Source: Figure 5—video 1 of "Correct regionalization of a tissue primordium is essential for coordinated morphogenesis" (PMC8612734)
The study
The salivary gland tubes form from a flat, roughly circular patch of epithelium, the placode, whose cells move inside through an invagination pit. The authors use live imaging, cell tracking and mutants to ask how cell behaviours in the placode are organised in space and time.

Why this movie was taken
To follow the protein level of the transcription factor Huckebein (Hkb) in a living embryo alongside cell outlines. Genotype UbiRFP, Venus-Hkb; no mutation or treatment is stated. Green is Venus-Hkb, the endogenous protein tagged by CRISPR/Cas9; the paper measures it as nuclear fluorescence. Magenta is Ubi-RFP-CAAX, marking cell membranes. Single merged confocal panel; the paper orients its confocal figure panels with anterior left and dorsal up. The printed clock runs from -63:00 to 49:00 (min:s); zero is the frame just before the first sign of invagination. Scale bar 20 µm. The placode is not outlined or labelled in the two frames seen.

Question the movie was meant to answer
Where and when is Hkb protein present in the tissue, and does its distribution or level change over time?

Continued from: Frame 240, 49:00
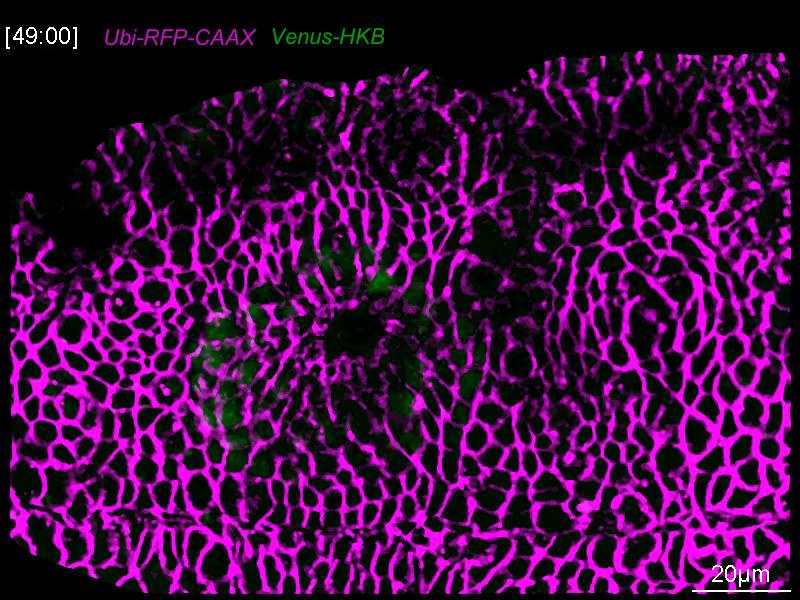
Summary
The salivary gland forms when placode cells constrict their apices and move inside through a pit. Here Huckebein (Hkb), reported by Venus on the endogenous protein, is patterned about an hour before that. At -63:00 it is strongest in a posterior cluster and weaker in two anterior groups. Many cells round up, probably in mitosis, with faint, diffuse Venus. Between -63:00 and -17:30 the middle group fades almost to background while a new group brightens between it and the posterior cluster. By -17:30 the posterior cluster is mostly small cells with distinct Hkb-positive nuclei, brightest along its posterior edge. Near zero the pattern becomes a patchy arc. From 10:30 tiny apices crowd together dorsal-posteriorly, then spread anteriorly. By 21:00 Hkb forms a nearly complete ring around these cells, joining the posterior cluster to the new anterior group, probably as one placode. Around 28:00 the dorsal-posterior corner probably begins to sink. Interior Hkb keeps falling, and the posterior arc dims after it, with only a brief, local gain dorsally at 38:30, while the anterior arc holds. By 49:00 a membrane-poor pit is about 10 µm wide, with neighbouring cells stretched toward it.

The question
The movie largely answers it for detectable nuclear Hkb. The protein is present long before the pit, its domain is rebuilt by loss in one group and gain in another (-63:00 to -17:30), and it then becomes a ring around a weak centre (21:00), with posterior dimming and a steady anterior arc to the end. Interior signal relative to the rim drops from about equal at -17:30 to roughly 0.4 at 21:00-28:00 and below 0.2 by 42:00. Bleaching does not explain this, because the anterior arc keeps its level. Nuclei sinking is a poor explanation away from the pit: in the same study's Fkh-GFP movie, a different embryo, nuclei stay visible across most of the placode at comparable times. Hkb is therefore probably transient, clearing from cells near and approaching the pit and persisting in those farther away. A true rise in waiting cells after invagination starts is not seen; the anterior arc had already reached its level beforehand. How much of the loss at the pit is protein decay remains open. Tracked cells, with nuclear Venus measured through depth against a constant nuclear marker, would settle it.

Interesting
1. Hkb appears diffuse in rounded cells and nuclear again in small cells afterward (-63:00 to -3:30). Daughters may inherit and reimport Hkb, preserving patterning through division. Confidence is moderate: cells were not tracked. A histone marker with lineage tracking and Venus summed per cell would test it.

2. Rounding largely ceases within the placode before invagination but continues around it. Other work finds that placode cells finish dividing earlier than the surrounding epidermis [PMC8253823], and that without Hkb they divide abnormally [PMC10869137]. Hkb seen here before invagination could therefore help keep division from disrupting constriction. Confidence is high for the pattern and moderate for Hkb's role, which this movie does not test. Following rounding and Hkb loss cell by cell would show whether a brief exposure is enough.

3. At 49:00, elongated cells form concentric arcs around a centre well posterior to the placode, without clear Hkb. This could be another primordium starting to fold, tissue strain or a curved surface cut by the imaged section. Confidence is high for the arrangement, low for its meaning. Longer volumetric imaging with primordium and myosin markers would distinguish these.

